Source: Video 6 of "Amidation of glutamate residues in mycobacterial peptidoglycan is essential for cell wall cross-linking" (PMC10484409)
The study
The authors use fluorescent probes and CRISPRi knockdown to examine MurT-GatD, an enzyme complex that amidates D-glutamate in peptidoglycan (cell wall) precursors.

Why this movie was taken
It appears to be one of the control movies of Mycobacterium smegmatis mc2 155 carrying the CRISPRi-MurT-GatD system without the inducer anhydrotetracycline, so the knockdown is off. No treatment is printed in the frames; this is inferred from the file number. Bacteria grow in a microfluidic device under flowing 7H9 medium. They are labelled in sequence with two fluorescent D-amino acids that are built into peptidoglycan: first TADA (red), then HADA (blue); labelling is given as 30 min. Fluorescence is overlaid on a transmitted-light image in a single panel. One frame every 10 min; the printed clock (hours:minutes) runs from 00:00 to 23:20. The scale bar is probably 5 µm, as in the related figure.

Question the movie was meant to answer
How do the cells grow and divide, and where on the cells are the two labels over time?

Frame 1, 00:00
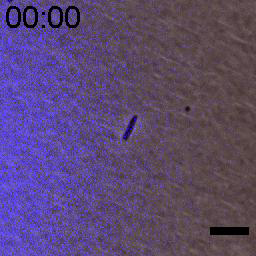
The system is a growing mycobacterial cell wall, here probably in *M. smegmatis* with MurT-GatD expressed normally, since the knockdown is inferred to be off. MurT-GatD amidates D-glutamate in the lipid-linked precursors; in other work, this modification helps transpeptidases cross-link the peptidoglycan. Mycobacteria are known to insert new wall mainly near their poles, usually faster at the old pole, while the sidewall stays comparatively inert. They divide by building a septum that becomes two new poles. Transpeptidases, especially L,D-transpeptidases, can exchange fluorescent D-amino acids into the wall, so TADA and then HADA should mark sites of wall synthesis and remodelling in two successive periods. Once free dye is gone, retained label can show where old wall stays and where unlabelled wall is added.

At the start, one isolated cell is a short, straight rod, about 3.5 µm long if the bar is 5 µm. It has no visible constriction, so it is probably early in its cycle, although a thin septum could go unseen. HADA-channel signal is patchy along the rod, and no TADA zone stands out. Because a strong HADA-channel haze also covers the cell-free medium, from free dye or uneven illumination, I cannot yet assign signal to poles or sidewall.

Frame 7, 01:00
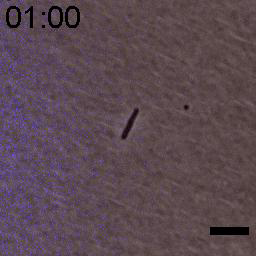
The cell is extending its wall lengthwise, as expected for a rod whose precursor amidation and cross-linking are intact. It lengthens from about 3.5 to 4.4 µm within the hour, with no clear widening. That is roughly 25–28% growth, or a doubling in about three hours if the rate holds, close to the usual *M. smegmatis* rate. Measured against the nearby stationary speck, nearly all the advance is at the end nearer the speck (about 0.7 µm), while the other end hardly moves (about 0.1 µm). This would fit faster insertion at one pole, probably the old one, but a sliding cell could look the same without a fixed mark on its wall.

HADA-channel signal fades steadily from cell and medium together, and stays strongest on the same side of the field throughout, so much of the earlier patchiness was probably background. Washout of free dye or bleaching is likelier than wall turnover, since growth this small could not dilute bound label so far. No distinct TADA zone or constriction is visible, so neither label yet identifies the growing wall.

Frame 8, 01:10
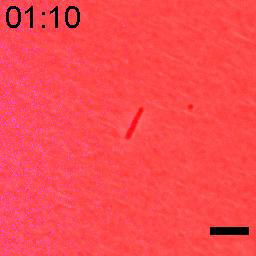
The cell probably now meets its first label. TADA signal rises abruptly across the whole field between two frames, cell-free medium included, as expected if the flow has just brought in free dye, although a change in exposure or display scaling could look similar. If so, L,D-transpeptidases outside the plasma membrane can begin exchanging TADA onto peptidoglycan stem peptides, most actively where new wall is being made. That exchange cannot be seen yet: the TADA channel is at its display ceiling in the medium, and the stationary speck takes on the same tint as the rod, so the even tint along the cell is background signal over dark objects rather than wall label. Bound TADA should become readable only after washout.

The cell keeps its straight shape and shows no constriction. Its length is about the same as ten minutes ago; the expected 3–4% gain is too small to measure here.

The earlier HADA-channel haze has nearly gone from the medium by now. Its slow, graded decay is what residual free dye washing out would produce, so this TADA rise may not be the first dye to pass through the device, although no HADA zone was seen on the cell.

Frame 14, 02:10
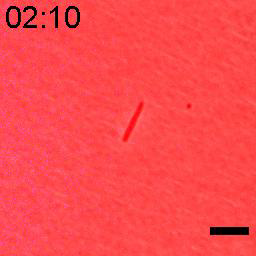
The rod keeps elongating at about the same pace, from about 4.5 to 5.6 µm in the hour. That 24–25% gain corresponds to a doubling in about three hours, so wall precursors are evidently still being made and inserted, with no visible slowing while the TADA signal is high. Relative to the speck, both ends now advance: roughly 0.7 µm at the end nearer it and 0.5 µm at the other. The earlier one-ended growth has therefore become bipolar, although slight sliding of the cell could alter this split. In other work, the new pole of *M. smegmatis* grows slowly at first and then speeds up (PMC6978421), which could explain the change. No constriction is visible, so division is not yet evident.

TADA-channel signal stays at its display ceiling across the medium, hiding any polar label and any change in dye level. It has lasted longer than the stated 30 min pulse, so either exposure to the dye is longer here or the wash has not yet begun. At 01:50 the HADA channel also flares across medium and cell, strongest on the side where the early haze was, and dies away within about 20 minutes. This was probably a brief leak of free HADA into the flow; it leaves no visible zone on the rod, but could have added a little HADA before the main pulse.

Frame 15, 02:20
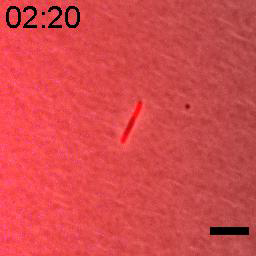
The cell now shows where it has built TADA into its wall: signal stays on the rod while it falls in the medium. The nearby speck loses its tint and turns dark, so the cell's signal is probably bound label rather than background. This supports dye arrival at 01:10, with free TADA present for about 70 minutes and now washing out, still unevenly across the field.

Retained TADA is stronger towards both ends than in the middle, with the longer labelled stretch on the side nearer the speck. This fits bipolar insertion, faster at that end, around older sidewall that exchanged little label. The zones together look longer than the roughly 1.1 µm gained during exposure, so blur or exchange into existing wall near the poles probably contributes.

The extreme tip nearer the speck looks darker. It could be new unlabelled wall, but a slight offset between fluorescence and transmitted light is as likely. Growth over ten minutes is within measurement error, and no constriction is visible.

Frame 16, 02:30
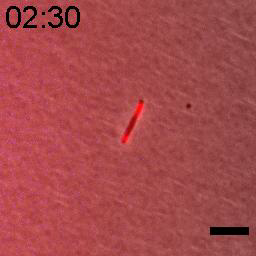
The cell is probably now adding unlabelled wall outside its TADA-labelled zones, as free probe continues to wash out. TADA signal in the medium drops further while the rod keeps its own, so the retained signal is very likely covalently bound in peptidoglycan. The contrast along the cell is now clearer: two strong zones toward the ends flank a weaker middle, consistent with older sidewall that exchanged little label.

The dark cap at the tip nearer the speck persists and is sharper, which favours new, TADA-free wall pushing the labelled wall back from the pole. At about 0.4 µm, however, it exceeds the roughly 0.2 µm this end should have added since washout began. TADA signal also spills slightly past one flank of the rod, so a small offset between the channels probably exaggerates the cap. The opposite tip shows at most a faint dark spot.

Net elongation is within measurement error, and no constriction or midcell TADA band indicates a septum.

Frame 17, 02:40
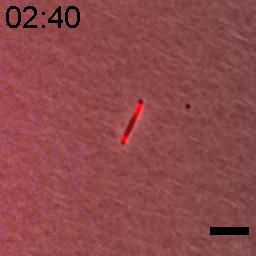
The cell is now probably laying down TADA-free wall at both poles. The tip farther from the speck, which showed at most a faint spot before, now carries a small dark cap outside its TADA zone, while the cap at the tip nearer the speck persists and is the larger of the two. A simple offset between the channels would darken one tip and push label past the other, so paired caps weaken that explanation, though offset or blur may still exaggerate their size. The unequal caps fit the faster growth seen earlier at the end nearer the speck; I would guess that this is the old pole.

TADA in the medium keeps falling while the two subpolar zones stay bright, as expected for bound label left behind as growth moves outward. The dimmer middle between them remains, so the older sidewall still shows little sign of insertion. Length is about 6 µm, a gain near measurement error, and neither a constriction nor a midcell TADA band marks a septum.

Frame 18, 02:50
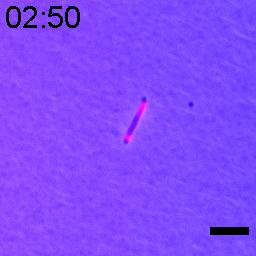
The cell has probably just met its second label. HADA-channel signal jumps across the whole field within one frame, cell-free medium included, much as TADA did at 01:10. Free HADA arriving with the flow is the likeliest cause, although the HADA-channel haze at the start means an exposure or scaling change remains possible. If it is dye, transpeptidases can now exchange HADA into peptidoglycan, probably most actively at the growing tips. That cannot be seen yet, because the speck takes on the same tint as the cell's TADA-poor tips and middle.

TADA stays in its two subpolar zones, so the first label is not being visibly displaced. The caps outside them persist, the far one now clearer, which supports TADA-free growth at both poles. TADA spilling past one flank suggests a small channel offset still distorts their size.

Length is about 6.2 µm, a gain within measurement error, and no constriction or midcell TADA band is visible.

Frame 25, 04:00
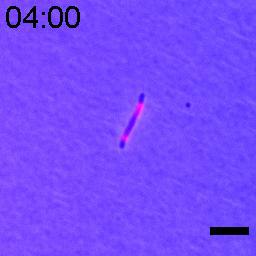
The cell is growing almost entirely by adding TADA-free wall at both poles. It lengthens steadily from about 6.3 to 7.5 µm in 70 minutes, while the span between the outer edges of its two TADA zones stays near 5.3 µm. The caps beyond those edges account for essentially all the gain, reaching about 1.2 µm at the end nearer the speck and 1.0 µm at the other. The edges are marks on the wall itself, so sliding cannot explain this. Such long caps also settle the earlier worry about channel offset.

Both poles gained about 0.5–0.6 µm, so the asymmetry I stressed earlier has mostly gone. A new pole catching up with the old one would explain this, but I cannot confirm which is old. The TADA-poor middle shows no measurable stretching, as expected for inert sidewall.

HADA-channel signal still floods cell and medium, so the caps probably contain HADA but cannot yet be distinguished from unlabelled wall. No constriction or septum is visible.

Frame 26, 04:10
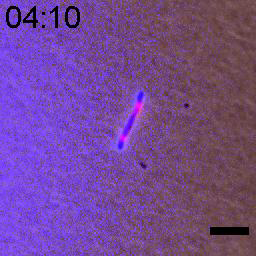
The cell now shows where it has put its second label: HADA stays on the rod, strongest at both tips, as free HADA begins to leave the medium. The drop is graded across the field. A newly arrived dark particle beside the cell, where the medium is similarly dim, lacks the tips' strong signal, so the cell's HADA is probably bound in peptidoglycan. This supports dye arrival at 02:50 and about 80 minutes of exposure.

The two HADA-rich caps lie outside the TADA zones, giving the order expected of polar growth: older wall inside, newer wall outside. They are longer than the 0.5–0.6 µm added per pole during exposure, and no unlabelled gap from the time between pulses is resolved. Blur or exchange into recently made wall could explain both.

The TADA-poor middle also carries weaker HADA-channel signal, either residual haze or low-level sidewall exchange. Length is about 7.8 µm, a gain within measurement error, and no septal band or constriction is visible.

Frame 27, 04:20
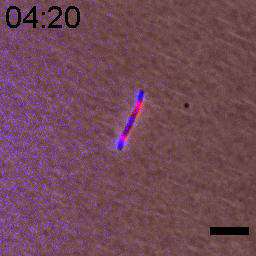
The cell now holds HADA as part of its wall while free probe washes out. HADA drops sharply in the medium and the speck loses its tint, but both tips stay strongly labelled, so the caps outside the TADA zones are very likely HADA-bearing peptidoglycan. The two labels now record successive rounds of growth at each pole.

The middle is more informative than before. HADA persists in a diffuse stretch near midcell, between the TADA zones and separated from them by dimmer wall, so residual haze no longer explains it well. It could be an early division site where septal synthesis is starting, which would fit an 8 µm cell, but it is broad rather than a sharp band and no constriction is visible. Low-level exchange into older sidewall is just as possible, and a septum should sharpen into a narrow band.

The extreme tips look slightly darker, perhaps the first wall made after HADA, though a channel offset is likelier this soon. Any elongation is within measurement error.

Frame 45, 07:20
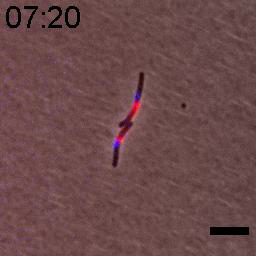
The cell has divided, and both daughters are elongating from their outer poles in wall that carries neither label. Dark caps appear outside HADA by 04:50 and reach about 2.5 µm at each end, while the HADA bands stay about 1 µm long and the TADA zones stay inside them. Each outer half now reads, from midcell outward, as old wall, TADA, HADA and unlabelled wall. Near-equal caps indicate that both poles grow at similar rates.

Separation starts with a slight midcell irregularity at 05:50. By 06:20 the halves are offset, and their new poles then slide past each other, probably as these also elongate. In other work, septal hydrolases such as RipA weaken the junction before it fractures abruptly. The daughter nearer the speck is longer (about 7.5 versus 6 µm), consistent with my guess that it has the old pole.

The break falls within the former midcell HADA stretch, and faint signal lingers there to 06:50. This modestly favours early septal labelling, although no sharp band formed; most of the septum was probably built after washout.

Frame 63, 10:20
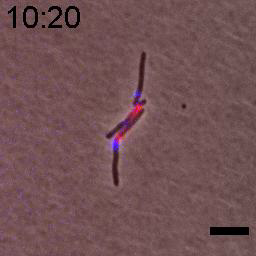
The longer daughter, nearer the speck, has divided again, and the split sorts the two labels. A bend at the junction between HADA and TADA becomes an offset break by 09:20, so the outer cell keeps the HADA band and the inner one the TADA zone. Each is about 6.5 µm long, so division fell near midcell, in wall originally made at a growing pole. Its new poles already slide past each other.

The sister grows from about 6 to 10.7 µm (a doubling in roughly 3.5 hours) without visible separation. Its smaller birth size may explain the delay, as adder-like size control would predict.

Poles from the first division elongate strongly too, adding about 2 µm each in largely unlabelled wall, comparable to the outer poles. This supports growth, not just sliding, behind their lengthening overlap. Faint HADA-channel signal in the overlap, set back from the dark tips, may be the former midcell label, though superimposed cells make this uncertain. TADA and HADA otherwise stay in compact zones, so the older sidewall shows little insertion.

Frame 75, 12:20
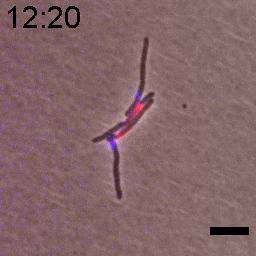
The shorter sister has now probably divided too, repeating the longer daughter's sorting of labels. A dark nub appears at its HADA–TADA junction by about 12:00. By 12:20 the HADA-bearing outer half is offset from the TADA-bearing inner half, though crossing cells make the exact break time uncertain. The halves are roughly 8 and 7 µm long.

If so, the sister separated nearly three hours after the longer daughter, having added about 9 µm since 07:20. This weakens my simple adder explanation, although completed septa may precede visible separation.

The longer daughter's two progeny grow from about 6.5 µm to roughly 10 µm. Relative to the compact HADA and TADA zones, the new poles of their division advance about 1.4–1.5 µm in these two hours, after only 0.4–0.5 µm in the first hour after separation. The outermost tips move 1.7–1.9 µm. New poles therefore elongate early, perhaps still accelerating, as in other work where a slow phase precedes fast new-pole growth (PMC6978421); their lengthening overlaps cannot be sliding alone. The new tips carry neither label, while the older bands neither lengthen nor move poleward, so their wall stays inert. The faint HADA signal in the overlap is no longer distinct.

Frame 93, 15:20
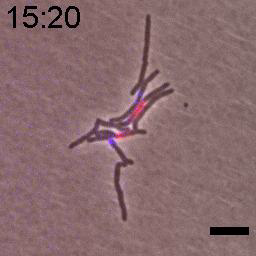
All four cells have kept growing and at least three, probably all four, have divided again, so each label is passing to a shrinking share of the lineage. The outer cell nearer the speck separates by 12:40. Its opposite counterpart bends from 13:30, sharply by 13:50, and breaks by about 14:20. Both split in unlabelled wall, roughly 1.5 and 3 µm beyond the middle of their HADA bands, leaving a label-free outermost cell. The shorter sister's inner cell kinks by 13:20 and separates by about 14:20 into a TADA-bearing and an essentially unlabelled cell. In the other inner lineage, the TADA-bearing part and its long unlabelled arm meet at an angle from about 13:00, and separate ends overlap there by about 14:30–15:00, so it has probably divided too, though crossing rods blur the break. The arm itself bends sharply by 15:20.

Outermost tips advance nearly 3 µm in three hours, and several new poles lengthen past their neighbours, while TADA and HADA remain compact. This supports continued polar growth with little sidewall insertion. The lengthening paired ends beside the farther HADA band also support my tentative 12:20 division. That outer cell separated again about two hours later, versus about 3.3 hours in the other lineage, so the 12:20 split was probably visibly delayed. Sharp bends before separation fit abrupt fracture of an already built septum, as known in *M. smegmatis* (PMC4999543).

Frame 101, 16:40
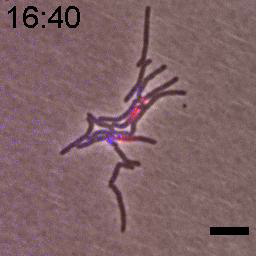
The colony has passed into another division round, and the newest divisions fall largely in wall made long after both pulses. The upper label-free outermost cell, about 10 µm long at 15:20, shows a midcell nub by 15:50, which widens into two overlapping ends by 16:40, leaving cells of roughly 7 and 6 µm. The lower outermost cell begins to bend about 16:00 and is sharply kinked by 16:40, probably after its outer wall cracked at a septum, but its halves are not visibly offset. The inner lineage that bent earlier now has an end projecting past its elbow, so it has probably separated too.

Beside the lower TADA zone, the unlabelled new-pole cap lengthens from about 1.6 to 2.6 µm, matching the roughly 1 µm gained by the upper outermost tip. The other TADA zone splits from about 16:00 into pieces of about 0.9 and 1.8–2.0 µm, together close to the 2.7 µm it measured before, while a dark gap opens between them. Label being divided rather than stretched favours a division within the zone, although an overlying rod could still interrupt it.

The weaker, diffuse HADA-channel signal also rises in cell-free medium, so it is not evidence of relabelling.

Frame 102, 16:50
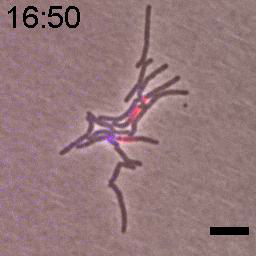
The colony is continuing the same polar growth, with no new separation visible in these ten minutes. In the recently divided upper outermost pair, the overlapping new poles reach about 0.3 µm farther past each other. That is near measurement error but in line with the roughly 0.1 µm per pole expected from earlier rates. The lower outermost cell stays sharply kinked without an offset between its halves, so a probable cracked septum has not yet let its new poles slide past each other.

The haze in the HADA channel eases only slightly in the medium as the transmitted light brightens, which also makes the unlabelled rods look less tinted, while the compact signal beside the lower TADA zone persists. This supports background rather than relabelling, with the original HADA retained in inert wall.

The split in the upper TADA zone also persists, now with dark cell material across the gap. Growing ends of two cells divided within the zone would look like this, but overlapping rods could also interrupt the signal.

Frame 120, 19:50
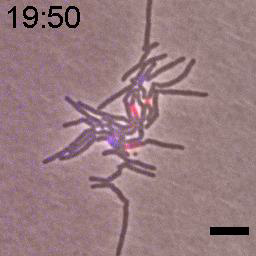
The colony is still dividing and elongating from its poles, with little sign of slowing, and snap-type separation is folding sister cells side by side. The lower outermost cell, kinked since 16:40, keeps its outer elbow until about 17:50; two parallel ends then emerge and reach about 2.4 µm by 19:50. This supports a cracked septum whose new poles later elongate, and its outer daughter is already bending again. The unlabelled rod running alongside the upper TADA zone notches at about 17:00, folds into an elbow by 17:30 and then sends out a free end, so it has divided as well. The inner lineage's elbow likewise opens into diverging ends, confirming the separation suspected earlier. A new end also emerges just outside the lower HADA patch from about 18:20, so unlabelled wall is again partitioned away from the label.

Beside the lower TADA zone, the cap grows from about 2.5 to 5 µm while the zone stays compact, clear evidence of new-pole growth beside inert wall. The two upper TADA pieces stay near 0.8 and 1.8 µm, and dark unlabelled ends now lengthen from the sides that faced the gap. This makes division within that zone the best reading, though crowding still hides the break itself.

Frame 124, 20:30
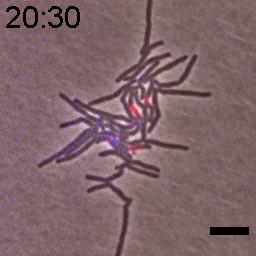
The colony keeps pushing out new poles and fracturing septa, and division has probably now cut the lower TADA zone off from its long unlabelled cap. A dark end appears at their junction by about 20:00 and extends roughly 0.6 µm beyond the TADA by 20:30, while the former cap lies beside and slightly past it. TADA stays compact, at about 2.2 µm, so this end is new-pole wall rather than stretched labelled wall. A rod crossing here makes the exact break uncertain.

Elsewhere, the lower outermost cell's long-standing bend sharpens and grows a small nub, so separation is probably starting. The upper outermost pair's overlapping ends lengthen past each other. A previously straight unlabelled rod beside the upper HADA patch bends by 20:30, which could be a cracked septum or contact with crowded neighbours. Free tips advance about 0.5 µm in 40 minutes, matching the earlier rate, so growth has not slowed. The two upper TADA pieces keep their lengths, as expected of inert wall now probably shared between two cells.

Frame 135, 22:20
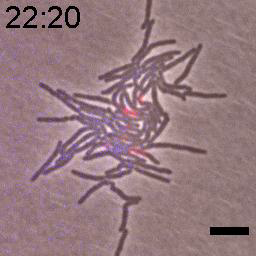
The colony is in another division round, and new-pole growth is now crowding the inner cells. Both vertical outermost cells, nearly straight at 20:30, have separated into overlapping ends, the upper by about 21:20 and the lower by about 21:40; their far tips lie outside the view, so the position of the break along each cell is unknown. The straight rod near the upper HADA patch breaks similarly by about 21:50, and its bent neighbour sharpens into a corner, favouring a cracked septum over contact. Below the colony, the old elbow opens into paired new poles reaching about 1.5 µm, and the short rod inside it kinks by 21:40–22:00.

The end beyond the lower TADA zone grows from roughly 0.6 to 2 µm while TADA stays near 2 µm, confirming that division. Free tips advance about 0.9–1.5 µm per hour, so growth has not slowed, though neighbours pushing whole cells probably adds to the faster ones.

Inner rods bow, and the larger upper TADA piece tilts without lengthening, probably because neighbours push it. Faint TADA traces between the zones could be residual label redistributed as cells overlap, while HADA has become hard to separate from the background over crowded rods.

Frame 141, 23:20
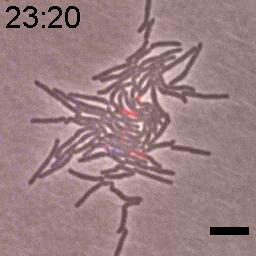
The colony keeps partitioning unlabelled wall into new cells. Two rods that were straight at 22:20 break near midlength: the one projecting on the left kinks by about 22:50 and now carries a nub, and the long one above the lower TADA zone bends and is offset by about 23:00. The upper vertical pair's overlap lengthens from roughly 1.6 to 2.4 µm, so poles born in the last round are already elongating.

Free tips advance only about 0.3–0.9 µm in the hour, less than the earlier 0.9–1.5 µm, but neighbours pushing whole cells makes this weak evidence of slowing. The lower TADA zone and the tip beyond it shift outward together, which favours pushing there.

HADA-channel haze falls across medium and rods together, leaving a patch beside the lower TADA zone; this again supports background plus retained label. The faint TADA between the zones persists as a streak, perhaps the weakly labelled original sidewall. After some 20 hours TADA remains compact, so old wall is largely inherited rather than rebuilt.

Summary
Each rod lengthens by inserting peptidoglycan at its poles, leaving old sidewall nearly inert, then divides across the middle to make two new growing poles. The founder lengthened from about 3.5 to 8 µm by 04:20. TADA arrived at about 01:10 and stayed bound towards both ends as free dye washed out from 02:20. TADA-free caps then formed outside it and accounted for essentially all growth from 02:50 to 04:00 (about 0.5–0.6 µm per pole). HADA, arriving at about 02:50 after a brief flare at 01:50, labelled these caps and a diffuse midcell stretch by 04:20.

Unlabelled wall appeared outside HADA by 04:50. The cell separated at about 05:50–06:20. By 09:20 the longer daughter had separated between its HADA and TADA zones, and by about 12:20 the shorter one probably had too. Later divisions fell increasingly in unlabelled wall, often with a sharp bend before the sisters slid alongside each other; one probably fell within a TADA zone at about 16:00, sharing it between two cells. By 23:20 a crowded colony surrounded a few compact TADA remnants.

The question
Growth and early label positions are answered clearly. Growth is bipolar: from midcell outward, each half reads old wall, TADA, HADA, then unlabelled wall (02:30, 04:20, 07:20). TADA then stays compact while unlabelled poles extend beside it (16:40–19:50). Division falls near midlength where whole cells can be seen, and separation is often abrupt (05:50–06:20, 09:20, 16:40).

Later label inheritance is answered only partly, because rods overlap and HADA becomes hard to separate from background. Septal synthesis is not resolved. The movie follows one founder, the uninduced state is inferred, and there is no induced comparison here, so it cannot show what MurT-GatD contributes. Apparent dye exposure was 70–80 minutes, not 30, and free HADA was probably also present briefly at the start and at 01:50.

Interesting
New poles elongate soon after visible separation: about 0.4–0.5 µm in the first hour after the 09:20 division, then about 0.7 µm per hour, against 0.8–1.0 µm per hour at the outermost tips. This fits a slow phase before fast growth, but faster and shorter than the lag of nearly three hours, at about 0.15 µm per hour, reported in other work (PMC6978421). Septa closing well before visible separation would make these poles older than they look and could explain the difference. I am moderately sure. Tracking many poles of known age with a Wag31 reporter and a short D-amino-acid pulse would test it.

Visible separation may lag behind septum completion. The shorter daughter separated nearly three hours after its sister, and one of its products separated again about two hours later; another cell stayed kinked for over an hour. I am fairly sure of the kink, less so of the delay. A membrane or cytoplasmic-exchange marker, with RipA depletion, could separate cytokinesis from wall fracture.

HADA, but not TADA, marked a diffuse midcell stretch close to the future break (04:20–06:20). It could be early septal synthesis or sidewall exchange, which D-amino-acid probes also report in other work (PMC6191288); I lean only weakly towards the septum. FtsZ imaging, short pulses, swapped dye order and L,D-transpeptidase mutants could distinguish them.

